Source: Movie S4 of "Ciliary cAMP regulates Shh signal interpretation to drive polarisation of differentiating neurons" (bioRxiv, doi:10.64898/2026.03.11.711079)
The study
The authors film newborn neurons in living slices of chick embryo spinal cord. They test how the Shh signalling modulators Smo and GPR161, and cAMP in the primary cilium, relate to Shh signalling, actin and axon formation.

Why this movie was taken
It is the control for GPR161 knockdown. The cell carries an RNAi construct against firefly luciferase that also makes RFP, shown in magenta, marking transfected cells. Green is cADDis, a cAMP sensor targeted to the primary cilium; its green fluorescence gets dimmer as cAMP rises. Neurogenin-2 was added to promote neuronal differentiation. The left panel shows magenta and green together; the right panel shows green alone. The printed clock runs from 0:00 to 4:40, read as hours:minutes because the paper states 5 h of imaging for this experiment. The methods give 10 min between exposures for recordings other than F-actin; many file frames are repeats. Widefield z-stacks were taken at 1.5 µm spacing. No scale bar is visible in the two frames seen.

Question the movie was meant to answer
In a control differentiating neuron, does the green signal in the primary cilium change over time, and if so, when and how?

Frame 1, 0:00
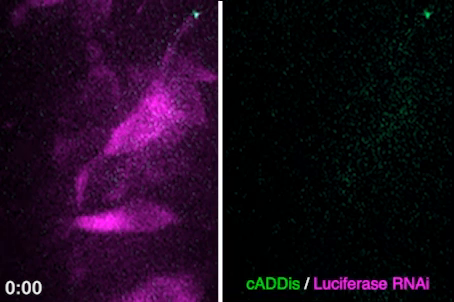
A newborn spinal neuron still has the long, bipolar shape it inherits from the neuroepithelium, with its primary cilium at the far end of its apical process. The RFP reporter fills a tapered cell body, from which a thin process runs to a compact spot of ciliary cADDis; the opposite, presumably basal, end narrows toward a small RFP-filled swelling that may belong to the same cell. In earlier chick work, such neurons shed their apical tip with most of the ciliary membrane, keep a small remnant at the tip of the withdrawing process, rebuild a cilium from it as the process retracts, and then extend an axon (PMC7252506). This frame cannot show whether the tip is still anchored at the ventricle.

The cilium is a small compartment whose cAMP can differ from the cell body's. In other cells, GPR161 there promotes cAMP production and PKA activity, restraining Shh signalling; Shh lets Smo accumulate and GPR161 leave (PMC7017137). Luciferase RNAi should spare GPR161, so this cell provides the baseline against which knockdown is judged.

At the start, cADDis is clearly detectable in the cilium and only faint over the cell body, consistent with ciliary targeting. Its brightness sets a starting point, not an absolute cAMP level: later dimming could mean rising cAMP, but also sensor loss, bleaching or defocus.

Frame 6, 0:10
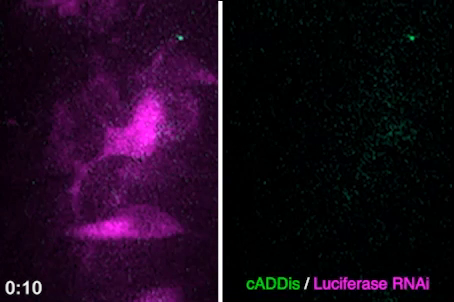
The neuron is withdrawing its apical process and carrying its cilium with it. In ten minutes the cADDis spot has moved noticeably closer to the cell body, while neighbouring cells shifted much less, so slice drift alone does not explain it. A tip that can travel this far is probably no longer held at the ventricle. That fits a neuron that has already shed its apical tip and is rebuilding a cilium at the end of the process, although no shedding is seen here. Actomyosin contraction is a likely driver, but this movie does not label it.

The cell body has become more compact and angular, probably as the cell gives up its stretched shape. On the opposite side, RFP now runs more clearly from the cell body into the curved process with its swelling, strengthening the idea that both belong to this neuron.

Ciliary cADDis persists as a compact spot, but its displayed signal is about a third lower. Background noise has fallen by about a quarter as well, so display scaling or focus could account for much of this, and one time point cannot establish a cAMP rise.

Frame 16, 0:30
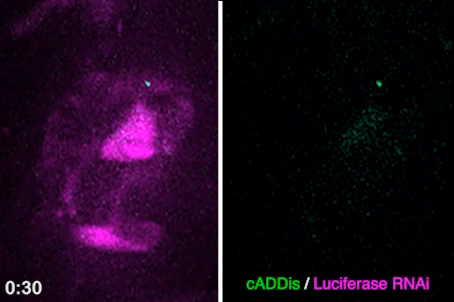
The neuron has nearly finished withdrawing its apical process, bringing the cilium close to the cell body. The gap between the cADDis spot and the cell body's pointed apical end shrinks by roughly two-thirds in 20 minutes, slightly faster in the first ten than in the second. The cilium therefore approaches the soma itself, beyond any shared drift. The soma is now a compact triangle, probably because the withdrawn process is being absorbed into it.

On the opposite side, the thin RFP link to the curved process is lost by 0:20, leaving a separate piece that has faded by 0:30. The neuron may be thinning or withdrawing a basal process, or the link may have left focus. This weakens my earlier suggestion that the process and its swelling belong to this cell.

Ciliary cADDis dips at 0:20 and is back to its 0:10 level by 0:30, a distinct, bright spot but still about 30% below its starting signal. The dip coincides with much lower background noise, which points to display scaling or focus, so retraction gives no clear evidence of rising ciliary cAMP. Faint cADDis over the soma is slightly clearer, perhaps reflecting non-ciliary sensor or focus.

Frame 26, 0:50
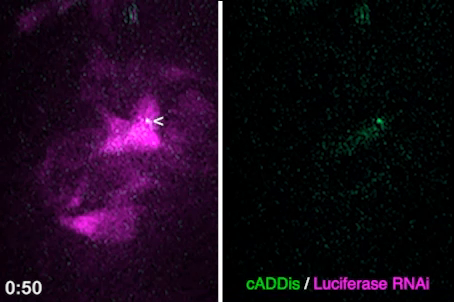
The neuron has now brought its cilium back onto the cell body, completing the retraction and probably starting to remodel the soma. Most of this happens by 0:40, when the cADDis spot jumps onto a blunt apical extension of the soma while the soma's base barely moves. By 0:50 the spot sits near the base of that extension, which reaches past it, so the cilium no longer marks the cell's tip, unless the overlap is only in projection. A second, broader protrusion has appeared beside the first. It could be exploratory and actin-driven, but actin is unlabelled and nothing yet identifies it as an axon.

Ciliary cADDis is bright at 0:40 and nearly as bright at 0:50, at most about a tenth weaker. It only stands out less, because faint sensor over the soma now lies beside it and background noise has doubled since 0:30, which suggests altered display scaling. Arrival of the cilium on the soma therefore brings no convincing sign of rising ciliary cAMP.

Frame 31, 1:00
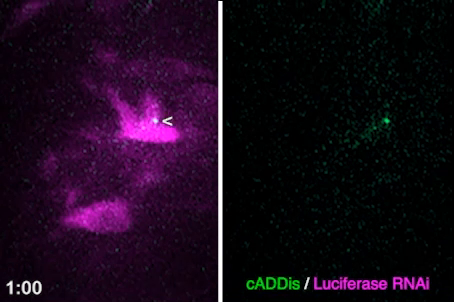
The neuron is now actively reshaping its soma, with its cilium staying on the cell body. The broader protrusion that appeared by 0:50 has become longer and thinner, while the one beside the cilium keeps its reach but narrows and fades. At the opposite face the soma flattens, withdrawing one corner and pushing out the other, so the cell body shifts sideways while the neighbouring RFP cell stays roughly in place. This looks like protrusion and retraction at different edges, probably driven by actomyosin. Ten minutes of growth does not make the longer protrusion an axon. The neighbour's outline also sharpened, so a focus change may exaggerate the new shape.

Ciliary cADDis remains a compact spot at the base of the narrower protrusion, slightly brighter than at 0:50, while the faint sensor over the soma has weakened. The cilium has thus settled on the soma, and the soma has begun to reshape, without any sustained dimming that would indicate rising ciliary cAMP.

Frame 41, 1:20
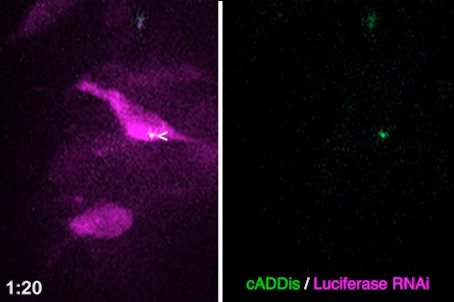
The neuron is breaking its symmetry: one protrusion takes over while its rival disappears. By 1:10 the longer protrusion has lengthened and thickened and bears a thin side extension at its tip, while the one beside the cilium has shrunk to a bump. By 1:20 that bump is gone, and the dominant process has a bent, narrow end, probably steered by actin. A thin process now also tapers from the soma's opposite end. The cell looks bipolar again, but either process could be a future axon, a leading process or a transient extension.

The cilium crosses the soma in two steps, ending near the face opposite its earlier position, while the soma's base and the neighbour barely move. The centrosome, which anchors the cilium, is therefore probably repositioning, although soma rotation could contribute.

Ciliary cADDis remains a distinct spot without clear further dimming, even as the somatic haze and background fade. Process growth thus begins without a convincing rise in ciliary cAMP.

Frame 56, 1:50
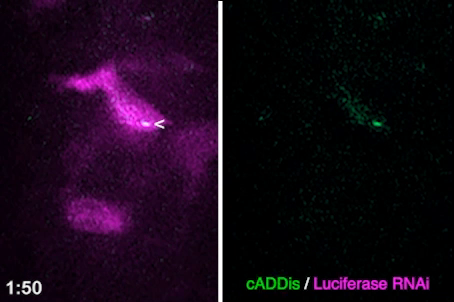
The neuron keeps its dominant process but remodels its tip, while the thin process at the opposite end shortens. By 1:30 the tip splits into a fork. By 1:40 the upper branch is gone and the process ends in a swollen, sideways-bent tip on a narrower neck. By 1:50 the bend is thick and the tip tapers. This fits an exploratory, growth-cone-like end probably driven by actin, but it has not yet become a steadily elongating axon. The opposite process is only a short point, so the cell's two ends are increasingly unequal. The cilium stays near that shorter end, away from the dominant process.

Ciliary cADDis blurs at 1:30, its peak falling by about half, then returns as a compact spot at 1:40 and a short streak at 1:50, both within about a tenth of the 1:20 signal. Another cilium-like structure sharpens at 1:30, so a focus change explains this brief dip better than a cAMP pulse. Somatic haze and background noise are higher by 1:50, but the ciliary signal itself has not fallen, so there is no sign of a sustained cAMP rise.

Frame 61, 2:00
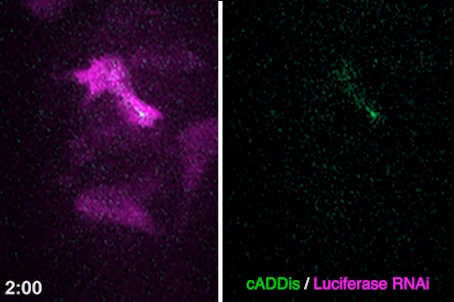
The neuron is redistributing its volume toward its dominant process, in one ten-minute step. At 1:50 the soma was broadest near the cilium. Now that part is a narrow neck with a short, flared end, while the process side has swollen into a broad, ragged head with several small points. The long bent tip has mostly shortened into this head, leaving a faint thread. The cell body, perhaps with its nucleus, may be moving into the process, or the process may be forming a large exploratory end; without a nuclear label these cannot be separated. Either way, this is not steady axon elongation.

The cilium stays at the opposite, narrow end; its slight shift is close to the small drift of some surrounding cells.

Ciliary cADDis is as bright as at 1:50, and faint sensor extends through the neck into the swollen head. Background noise has about doubled, so the spot only looks less distinct. The large shift of cell volume therefore happens without measurable dimming of the cilium, and there is no sign of rising ciliary cAMP.

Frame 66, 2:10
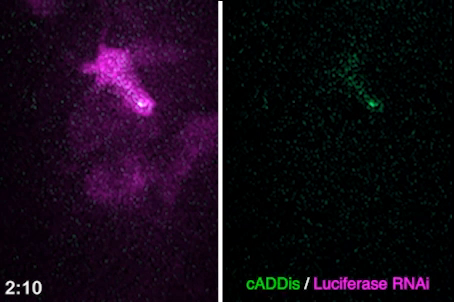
The neuron keeps its lopsided, club-like form but tidies both ends, which looks more like consolidation than outgrowth. The head has rounded up. Its long point and trailing thread toward the former process tip have shortened to a stub, while a fine new spike projects from another side. Such quick turnover suggests filopodium-like, actin-driven probing, with no axon shaft yet. At the cilium end, the flared corner has pulled in to a blunt, rounded tip, and the head now lies slightly closer to the cilium. The compact head fits a cell body that has moved there somewhat better than a spreading growth cone, but that remains a guess without a nuclear marker.

The whole cell and cilium shift together, as does a neighbour that also blurs, so tissue drift and refocusing probably explain most of this displacement.

Ciliary cADDis remains a compact spot, about as bright as at 2:00, with weak sensor along the neck and head. Consolidation of the cell body thus comes with no sign of rising ciliary cAMP.

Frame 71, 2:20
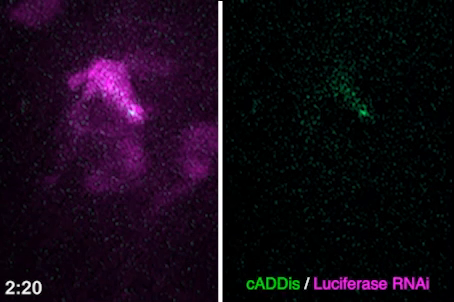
The neuron is turning its club shape into a wedge, with its volume spreading from the rounded head into the neck while the cilium stays at the narrow end. The step between head and neck has smoothed into a continuous taper. The fine spike seen at 2:10 is gone, as expected for a short-lived, filopodium-like probe. The stub on the side away from the cilium persists and is slightly longer and thicker, bending beside a second short point. This side may be where outgrowth is being favoured, probably through actin, but neither extension is yet an axon. A faint arc below could be a thin process or an out-of-focus neighbour.

The head and cilium shift together, as does a neighbour beyond the head, so drift explains most of the displacement. Other neighbours change outline, so refocusing may exaggerate the wedge.

Ciliary cADDis remains a distinct spot of similar brightness, while sensor haze over the neck and head is slightly stronger. There is still no sustained dimming that would indicate rising ciliary cAMP.

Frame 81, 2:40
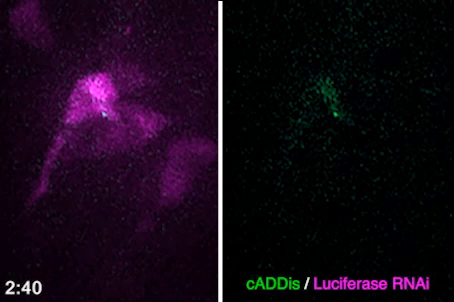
The neuron now has a long, thin process leaving the side of its soma away from the cilium, its best axon candidate so far. By 2:30 RFP runs from the stub side into a faint, beaded process. By 2:40 that process is smoother and joins a broad, tapering shoulder. Its length, well over that of the soma, would be a lot to grow in ten minutes, so part of it probably existed out of focus; the faint arc at 2:20 may have been its beginning.

Meanwhile the soma rounds up. Its wedge persists at 2:30, then the cilium end pulls in by 2:40, bringing the cilium about a third closer to the head. This exceeds shared drift and suggests contraction, although tilting could foreshorten it. A faint lobe beyond the cilium could be a neighbour.

Ciliary cADDis is a short streak, then a smaller spot that stands out less from the somatic haze than at 2:20. Rescaling alone would not easily alter that contrast, so ciliary cAMP may be rising, but focus and cilium orientation remain alternatives.

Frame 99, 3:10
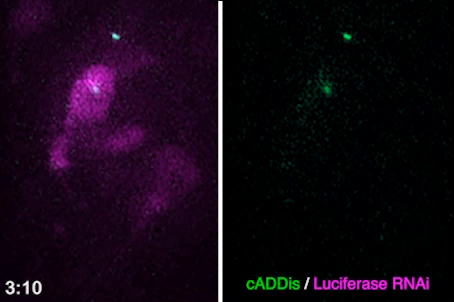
The neuron pulls back or loses sight of the far half of its axon candidate, leaving a shorter process with a swollen tip. At 2:50 the process thins into a thicker inner stretch and an apparently separate distal piece. That piece is gone by 3:00, and by 3:10 the remainder ends in a club. This fits retraction, with membrane and cytoplasm gathering at the tip, but the distal part may have left focus, so axon commitment remains unproven.

The soma's pointed cilium-side corner is absorbed, leaving an oval tapering into the process. The cilium moves inward from that corner, then toward the pole opposite the process, probably through centrosome repositioning or soma rotation. The faint lobe now looks separate, supporting a neighbour.

Ciliary cADDis is a weak streak at 2:50, then a clearer spot at 3:00 and 3:10 against weaker somatic haze, so 2:40's hint of rising cAMP was not sustained. A second bright spot beyond the soma, probably another cilium or a fragment entering focus, cautions against reading this recovery as falling cAMP.

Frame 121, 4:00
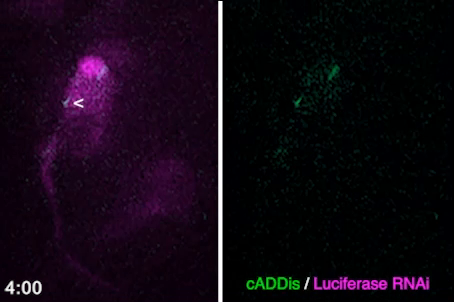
The neuron now extends its strongest axon candidate, while its cilium moves along the soma toward the side from which that process arises. By 3:20 the swollen tip has spread into a triangle with a fine tail. The tail lengthens at each step, and by 3:40 a barely visible trace already follows much of the path that is clearly filled at 3:50. By 4:00 the process is thicker and continuous, the triangle has merged into its shaft, and the tip has advanced only slightly further. This stepwise gain favours real growth by a thin leading part that then fills, probably supported by actin and microtubules, although focus may add to the change at 3:50.

The cilium reaches the soma's lateral edge by 3:30 and shifts further toward the process base by 4:00, reversing its earlier move toward the opposite pole. The centrosome is probably repositioning, although soma rotation could contribute.

Ciliary cADDis brightens again at 3:40, then falls by about a quarter to a faint streak at 3:50 and 4:00. The dimming accompanies axon-like elongation and could report rising ciliary cAMP. However, a second cilium-like structure, possibly a neighbour's, reaches the soma and also fades by 4:00, so focus, bleaching or display scaling remain plausible.

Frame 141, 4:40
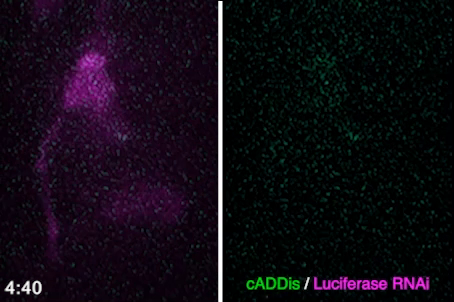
The neuron keeps its axon candidate, and its cilium moves to the base of that process before the ciliary signal is lost within about twenty minutes. By 4:10 the soma tapers toward the process, with a compact cADDis spot at that corner, still there at 4:20. The centrosome is probably repositioning toward the axon side. At 4:30 the soma's corner pulls back from the process, leaving a faint gap or thin neck, and by 4:40 a thin link is visible again. The process persists, but its far tail is lost by 4:20, by retraction or by leaving focus, so elongation has paused. A faint lobe beneath the soma separates and fades, then a short extension appears on the side away from the process by 4:40.

The cADDis spot at 4:10 and 4:20 is sharper than the streak at 4:00 but holds little or no more total signal, so this is not a clear recovery. By 4:30 only a doubtful speck remains, at the withdrawn corner, and by 4:40 no cilium is identifiable; the faint patch on the new extension cannot be assigned to it. Background noise is similar at 4:20 and 4:40 and the process stays visible, so display scaling, bleaching alone or gross defocus explain the loss poorly. In two other control neurons from this study, ciliary cADDis also collapses within ten minutes after the cilium reaches the soma. A late rise in ciliary cAMP is therefore the leading reading here, but cilium loss or local defocus cannot be excluded.

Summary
A newborn neuron must give up its neuroepithelial shape before building an axon, while its cilium serves as a small signalling compartment where cAMP can restrain Shh responses. At 0:00 the cilium sits at the end of a long, presumably apical process. The neuron withdraws this process and brings the cilium onto the soma by 0:40–0:50. It then tries out competing protrusions. One dominates by 1:20, but it is absorbed into a broad head by 2:00. A thin process, the first strong axon candidate, appears on the side away from the cilium at 2:30–2:40, shortens by 3:10, and extends again from 3:20 to 4:00. The cilium crosses the soma and reaches the base of this process by 4:10–4:20, then its signal disappears. The process remains at 4:40, although its far tail is lost. Actin and microtubules probably drive these changes, but neither is labelled. Apical tip shedding, known from earlier chick work (PMC7252506), was not seen.

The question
The movie answers this partly. Ciliary cADDis does change, and mainly late. After an initial fall of about a third during retraction, it holds or rises slightly from 0:50 to 2:20, apart from one blurred time point at 1:30. It drops by about 40% by 2:40, recovers partly at 3:00–3:40, and is low again from 3:50. It is then almost entirely lost between 4:20 and 4:40, with the cilium at the axon candidate's base. Arrival on the soma at 0:50 brings no clear dimming. The late loss is the best candidate for rising ciliary cAMP: background noise barely changes across it, and it is much faster than the gradual RFP decline. Two other control neurons in this study show a similarly abrupt loss after their cilium reaches the soma, whereas the GPR161-knockdown cell shown keeps its ciliary signal to the end. The authors' title for this movie also reports elevated relative ciliary cAMP. Still, noise varies more than tenfold across the movie, so display contrast is not constant, and cilium loss, orientation or local defocus remain possible. One cell without a cAMP-insensitive ciliary reference cannot prove the cause.

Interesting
1. The cilium repositions across the soma (1:10–1:20) and later reaches the axon candidate's base (3:30–4:20), after that process first appears. The centrosome may follow or stabilise axon choice rather than initiate it. Confidence in the movement is moderate, and in its role low. Test: image a centrosome marker with nucleus and microtubules in 3D, then perturb centrosome position.

2. The early dominant process (1:20) does not visibly persist as the final axon candidate. The neuron may sample and discard polarity before commitment. Confidence is moderate, since processes can leave focus. Test: track membrane and F-actin in deep z-stacks, with a later axon marker.

3. Faint somatic cADDis largely follows the brightest RFP, as cell thickness would predict, but at 2:40 the region between the cilium and the head has more cADDis per RFP than the broad shoulder. This could be sensor in secretory membranes near the centrosome. Confidence is low. Test: co-image Golgi and recycling-endosome markers with a cAMP-insensitive version of the sensor.

